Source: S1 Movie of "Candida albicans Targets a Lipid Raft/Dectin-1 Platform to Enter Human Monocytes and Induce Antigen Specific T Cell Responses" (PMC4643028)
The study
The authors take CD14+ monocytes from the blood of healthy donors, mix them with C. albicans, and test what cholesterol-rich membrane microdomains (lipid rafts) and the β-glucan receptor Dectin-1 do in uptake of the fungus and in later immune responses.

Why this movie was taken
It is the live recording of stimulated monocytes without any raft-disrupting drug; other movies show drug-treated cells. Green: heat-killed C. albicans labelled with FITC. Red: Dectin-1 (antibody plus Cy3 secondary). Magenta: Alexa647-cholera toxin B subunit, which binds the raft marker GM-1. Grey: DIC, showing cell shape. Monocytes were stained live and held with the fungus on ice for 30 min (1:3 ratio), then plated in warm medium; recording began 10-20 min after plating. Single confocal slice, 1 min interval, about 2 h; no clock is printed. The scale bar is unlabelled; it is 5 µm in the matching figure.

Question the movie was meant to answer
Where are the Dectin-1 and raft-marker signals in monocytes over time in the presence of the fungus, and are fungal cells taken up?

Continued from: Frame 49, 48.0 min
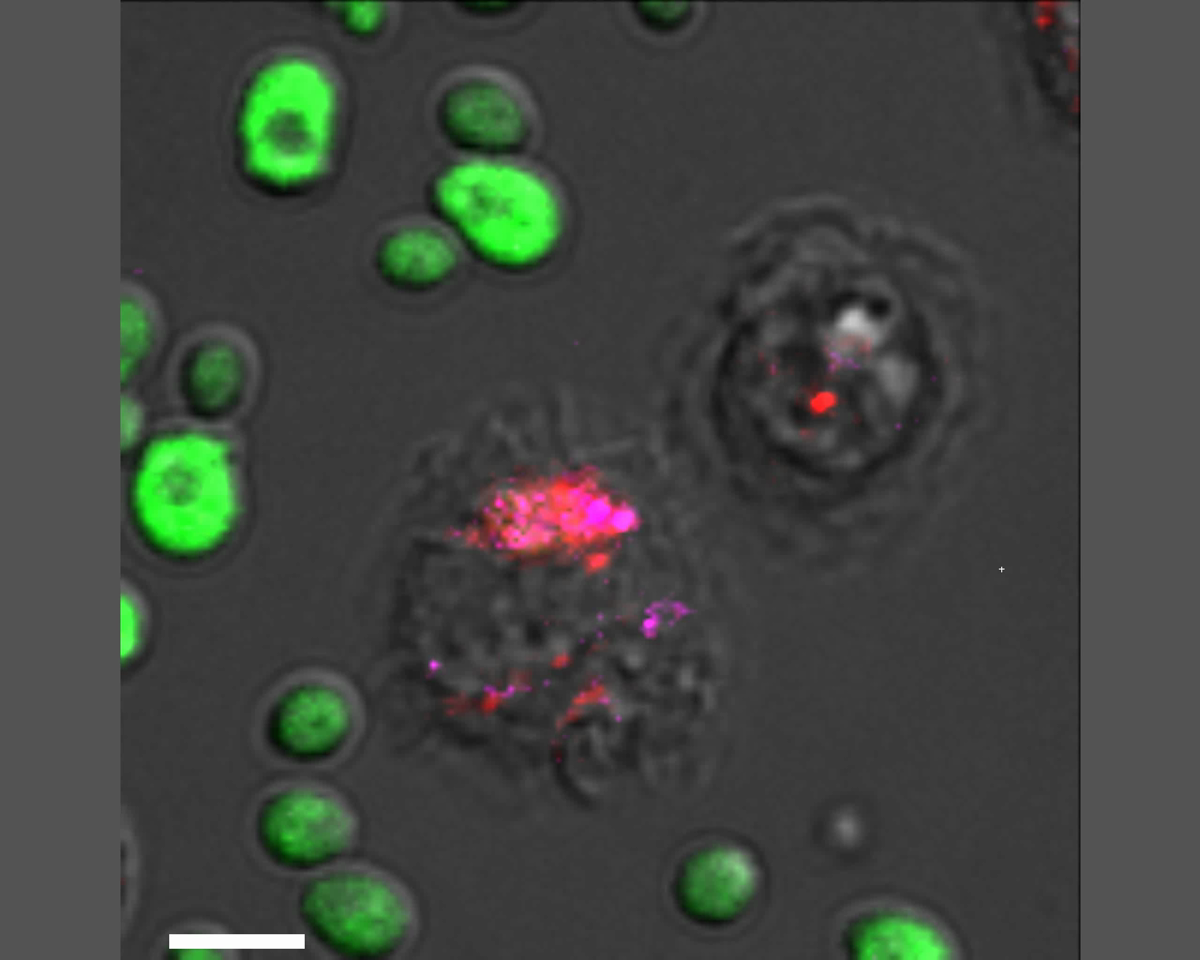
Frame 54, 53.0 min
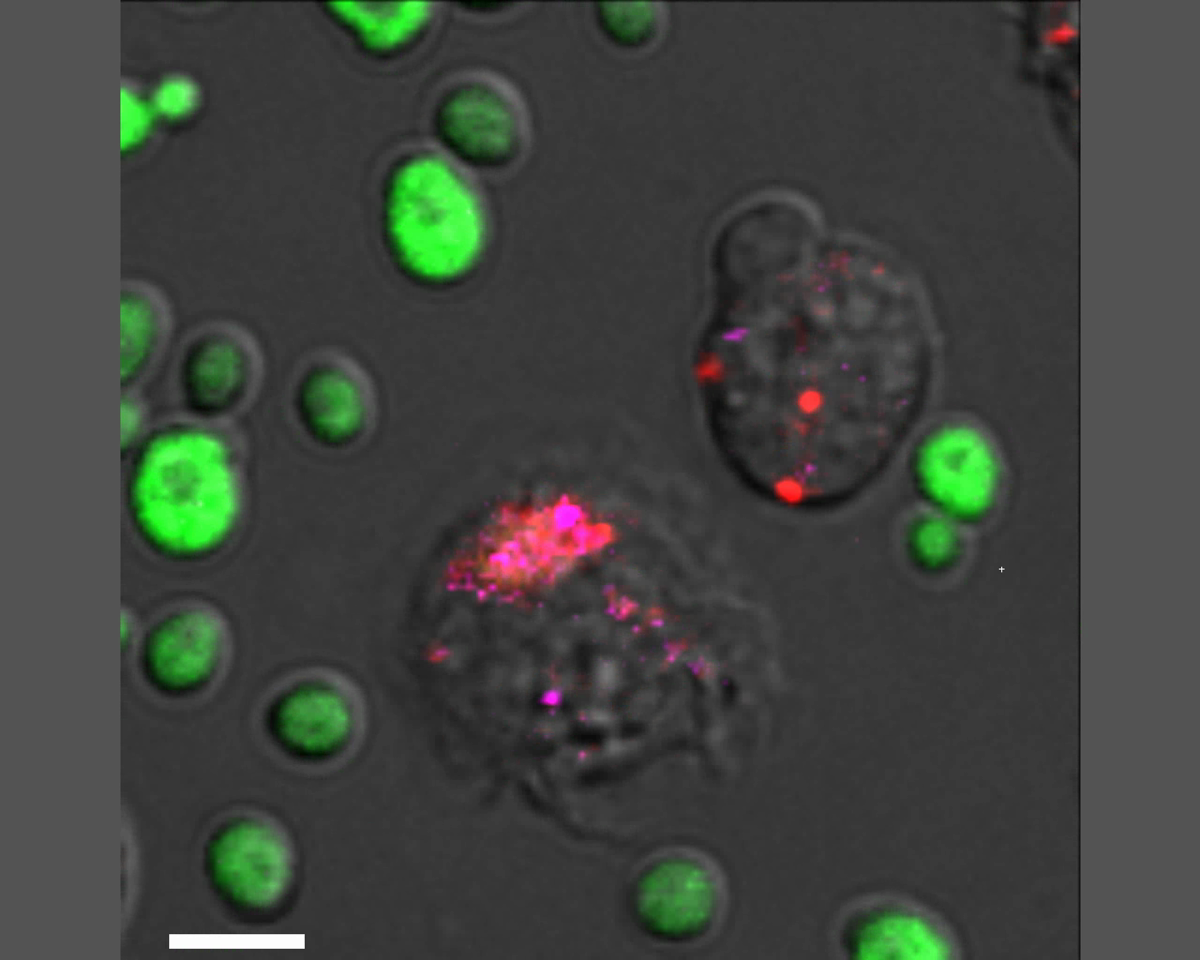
The neighbouring monocyte switches from ruffling to blebbing. It draws in its broad skirt by 50 minutes, and at 51 a smooth, round bleb stands out toward the central cell while a broader bulge forms on the far side. By 52 the first bleb has gone and another has risen from a different flank, and by 53 only this one remains, on a broader base. Probably actomyosin contraction raises internal pressure, pushing out membrane wherever it is weakly held to the cortex, and each bleb is pulled back within a minute or two. This can serve movement, but stress or early death remains possible. The blebs carry almost no Dectin-1 or GM-1, although both brighten beside the base of the first. Dectin-1 reappears at the rim, so its earlier loss was probably a shape or focus effect. A budding yeast pair now lies beside this cell, but the brightest rim patches do not face it and no uptake is visible.

The central monocyte keeps its mixed assembly, which tilts by 52–53 minutes with its GM-1 focus still toward the neighbour-facing end, again favouring whole-structure turning. It extends and withdraws a thin protrusion, then spreads a broad lamella on the far side, capturing nothing.

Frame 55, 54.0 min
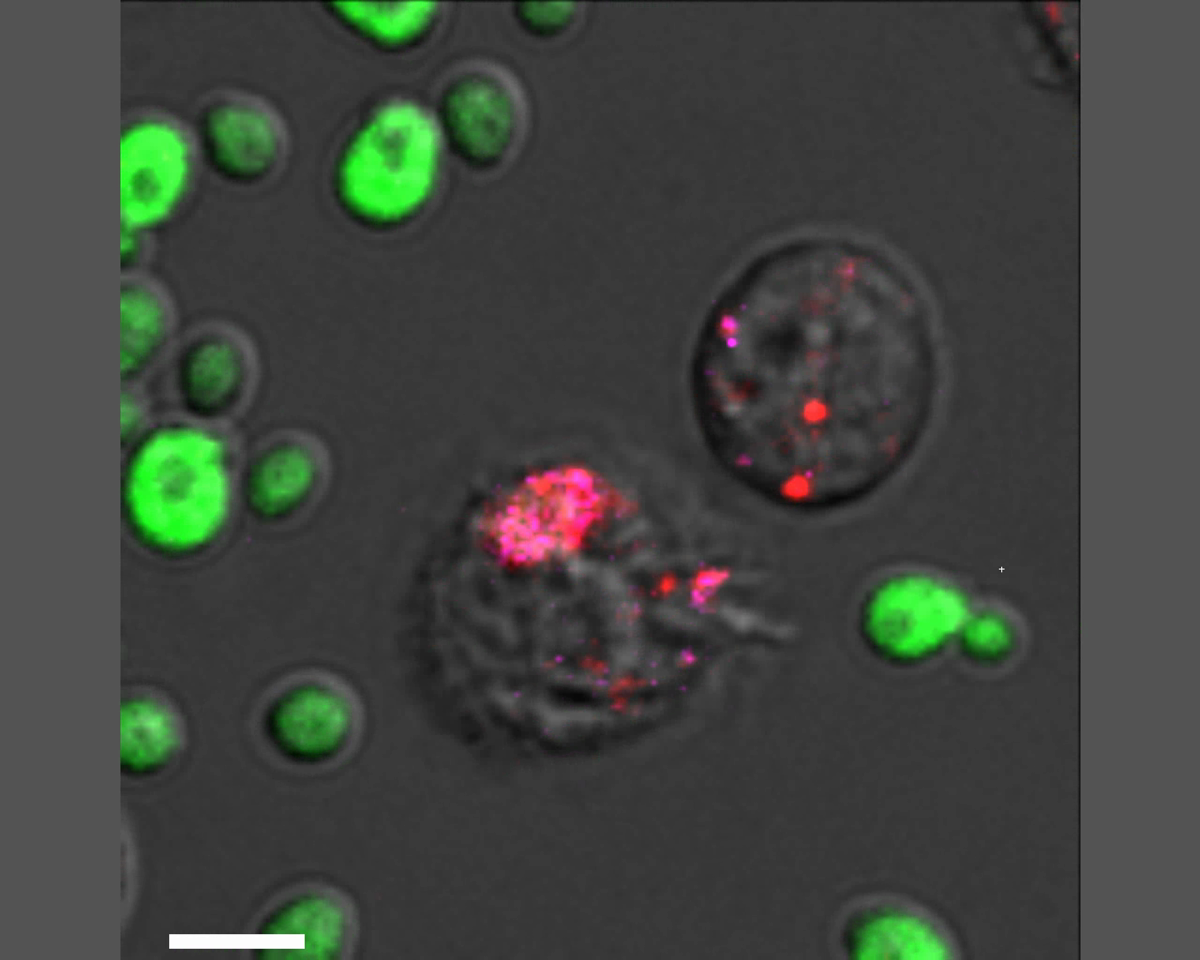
The neighbouring monocyte retracts its bleb and becomes smooth and round within a minute. This reversal suggests that the actomyosin cortex re-formed under the bulge and pulled it in, making early death less likely, though stress remains possible. Its two brightest Dectin-1 spots, one inner and one at the rim, barely move, so the retraction left them in place.

The central monocyte withdraws its far-side lamella and extends thin, pointed protrusions on another side, showing how quickly its actin can redirect. Small Dectin-1/GM-1 patches there give way to brighter clusters near the protrusions' base. A budding yeast, probably the pair that was beside the neighbour, now lies about 2–3 µm beyond the tip. This could be the start of a capture, but there is no contact, and clusters have formed elsewhere without one.

The main assembly becomes more compact, and its bright GM-1 focus gives way to fine mottling. Simple turning in the plane does not explain this; tilting out of the slice or GM-1 redistribution could.

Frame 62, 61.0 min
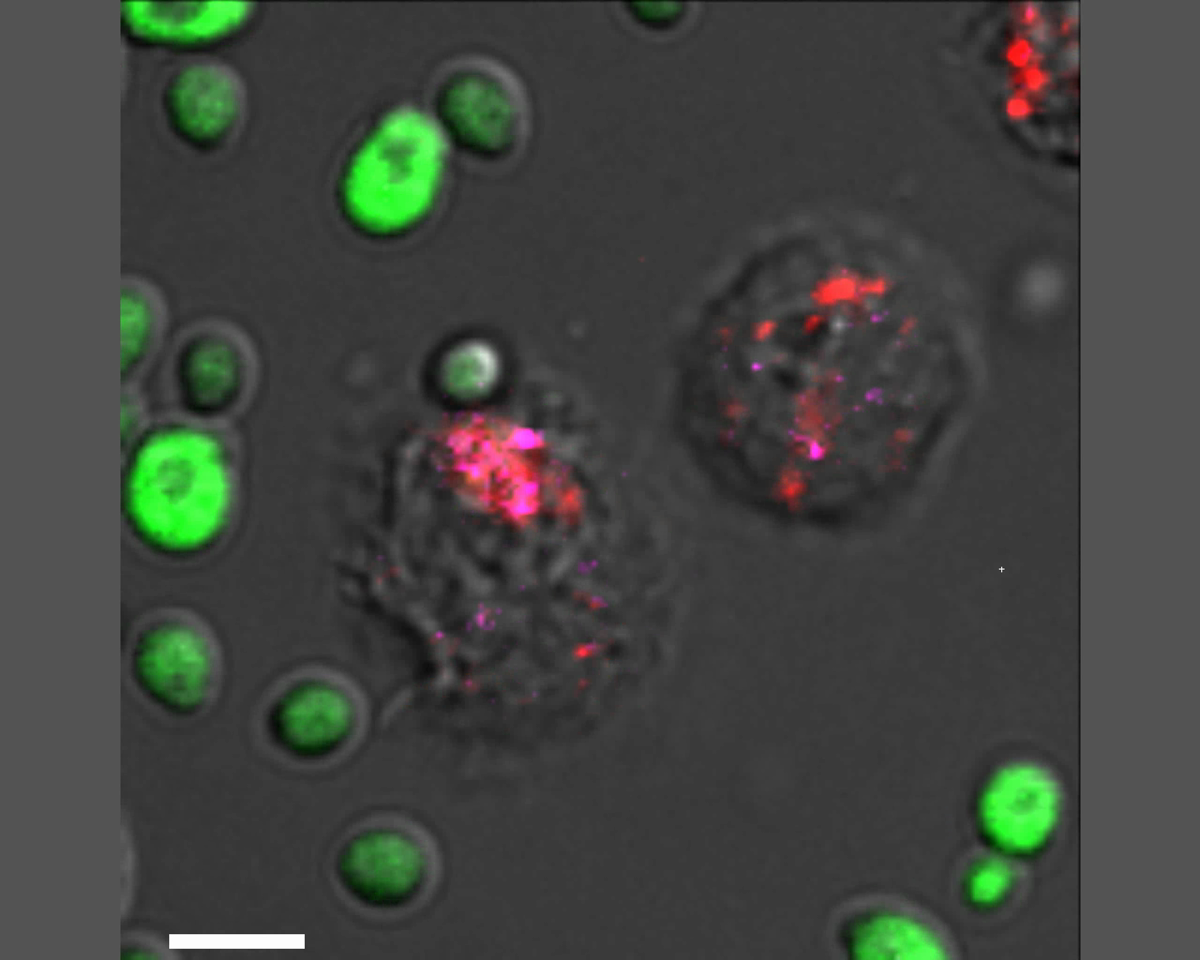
The central monocyte has reached a second yeast but not taken it up. A single yeast drifts over until it meets the cell's ruffled margin at 60 minutes, beside the Dectin-1/GM-1 assembly, with membrane projections on both sides. At 61 it still lies there, dimmer and with its DIC shading changed, so it has probably risen in focus, perhaps lifted by membrane. It could be tethered by Dectin-1, but no new cup has formed around it, and the nearby assembly predates contact. The pair beyond the earlier protrusions drifted off by 55 minutes as they withdrew.

The assembly's bright GM-1 focus is back at the neighbour-facing end by 55 minutes and persists there through 60, then the structure tilts. Its return favours movement through the slice over lasting GM-1 dispersal at 54.

The neighbour spreads again, supporting recovery from blebbing. It gathers Dectin-1 into a growing patch with little GM-1 and no yeast nearby, further evidence that such clusters need no visible fungal contact.

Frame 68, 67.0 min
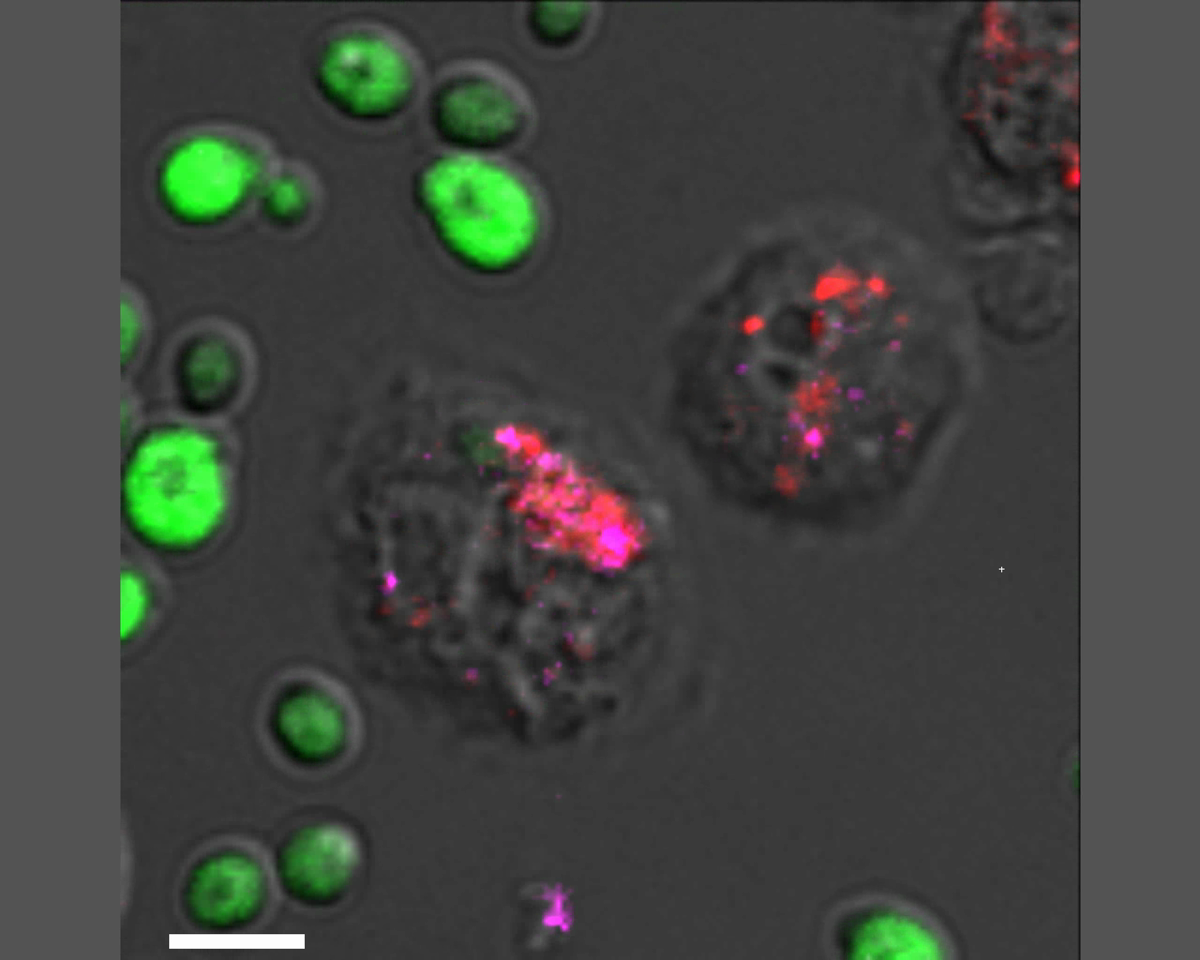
The central monocyte captures a second yeast, but only after first contact fails. What is probably the same yeast rides over the margin at 62 minutes, then floats free at 63–64, weakening the tethering idea. At 65 a thin protrusion reaches toward it, with a small Dectin-1/GM-1 cluster near its base. By 66 ruffles surround the yeast within the cell outline, and both markers dot its edge. This again fits rapid, actin-driven phagocytosis, though one slice cannot show closure.

By 67 its FITC has fallen to about half the level before contact, beside a bright Dectin-1/GM-1 extension of the older assembly. The fall over two minutes resembles that after the first capture, so phagosome acidification is a good candidate, with a change of focus also likely as the cell lifts and folds around the yeast; digestion would be slower. The extension could be receptor and raft membrane recruited to the new yeast, or the old assembly stretching past it. Its main GM-1 focus stays at the neighbour-facing end.

Another protrusion at 64 carries a cluster near its base but captures nothing. The neighbour keeps its Dectin-1 patches almost fixed without yeast, so clustering alone does not predict uptake.

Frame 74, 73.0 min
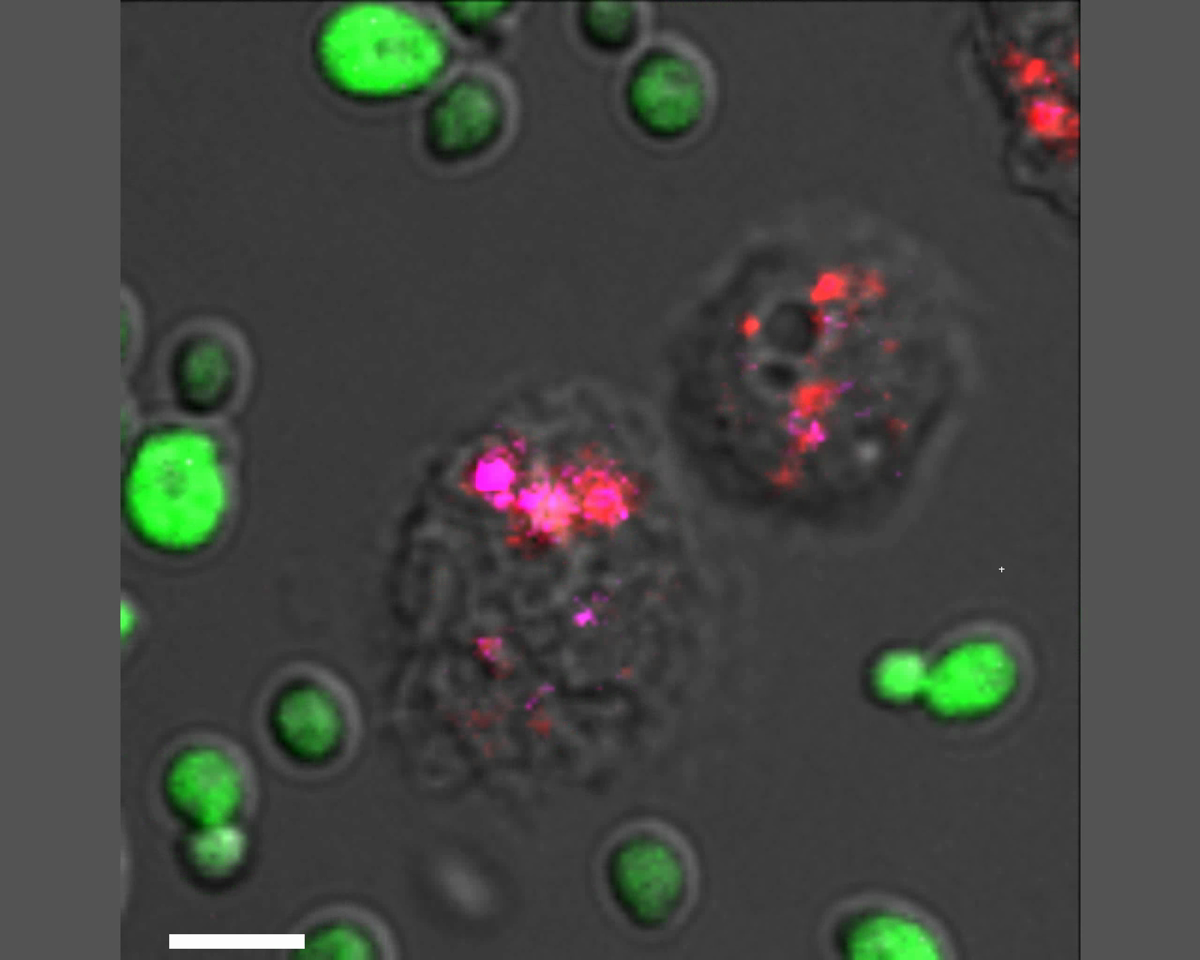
The central monocyte is coating its second yeast's phagosome with Dectin-1 and GM-1 membrane, repeating the delayed build-up after the first capture. Faint FITC persists at 68 minutes and then disappears, but a dark-rimmed round body 2–3 µm across, the size of the yeast just taken in, can be followed at the site in transmitted light. From 69 minutes a separate cluster carrying both markers occupies that site, and by 72 it is a dim, speckled disc that matches this body beside the main assembly. The yeast is therefore probably still in the slice with its FITC quenched and bleached, and the new cluster reflects local recruitment, not the older assembly merely stretching past.

By 73 minutes GM-1 forms a bright, compact focus at this site, while the older assembly's neighbour-facing end is mainly Dectin-1. Raft membrane could have coalesced, or a toxin-labelled vesicle arrived, perhaps from the first structure; a change in the plane crossed is also possible, as no transfer is visible.

The cell keeps ruffling, and smaller clusters elsewhere come and go within a minute or two. The neighbour keeps its smooth outline, its Dectin-1 patches nearly fixed and no yeast inside.

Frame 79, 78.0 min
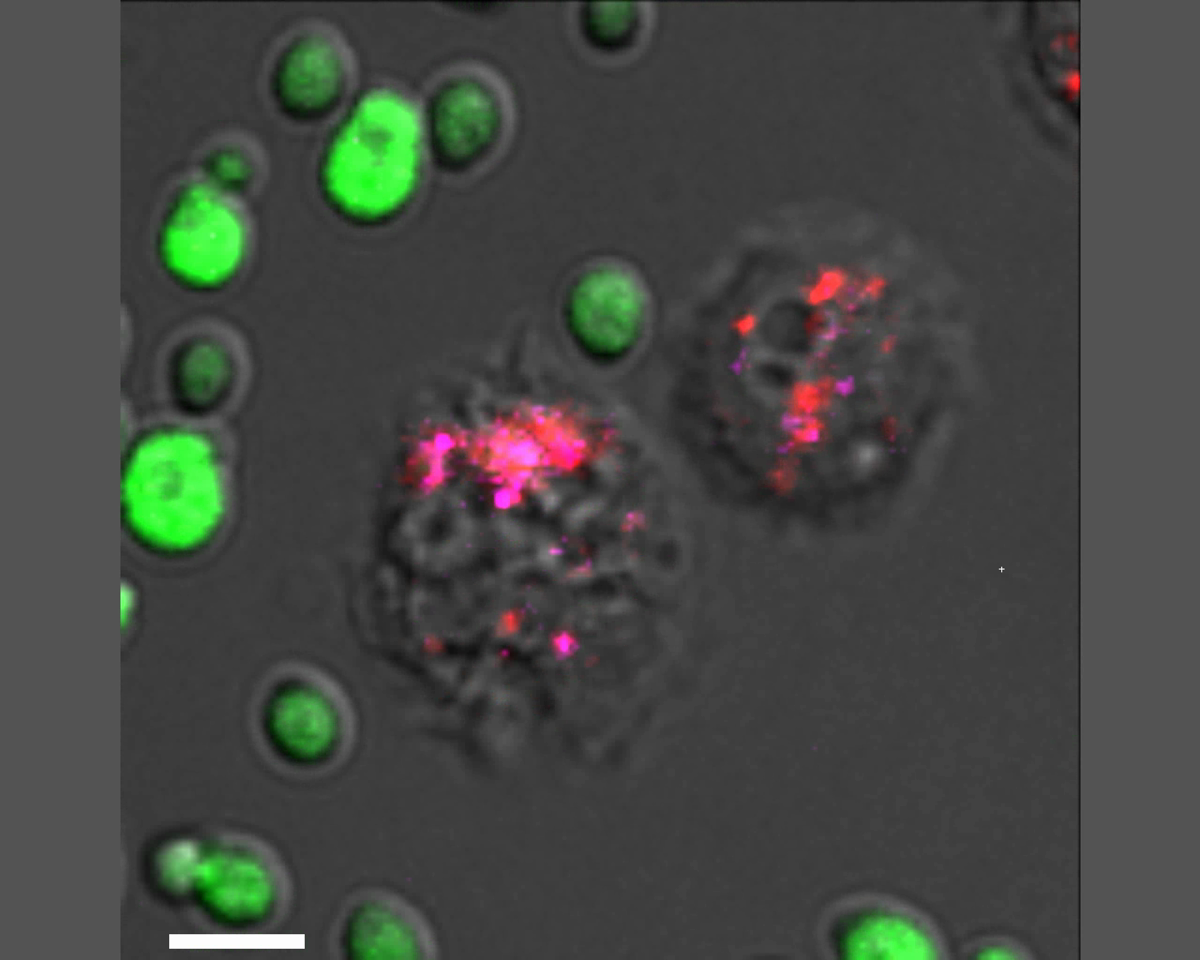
The central monocyte keeps both capture-site assemblies, but their membrane markers remain mobile. GM-1 brightens again at the main assembly's neighbour-facing end by 74 minutes, while the compact focus at the second site breaks into a speckled disc by 75. The disc's return, over the same dark-rimmed round body, supports marker-coated phagosome membrane, and the rapid GM-1 recovery weakens my suggestion that the first structure had lost its raft membrane to the second. By 78 minutes the two clusters have separated slightly, consistent with two neighbouring phagosomes. No clear FITC fills them, but free yeast have bleached heavily by now, so this says little about their contents. A bright GM-1 spot at their inner edge from 77 minutes may be a labelled endosome docking or leaving.

The cell redirects its protrusions almost every minute and forms curled folds by 77, probably through actin-driven ruffling. A free yeast drifts to within about 1–2 µm of its margin, between the monocytes, without an engulfing cup.

The neighbour keeps nearly fixed Dectin-1 patches around two rounded vacuoles without FITC, so its receptor clusters persist without visible uptake.

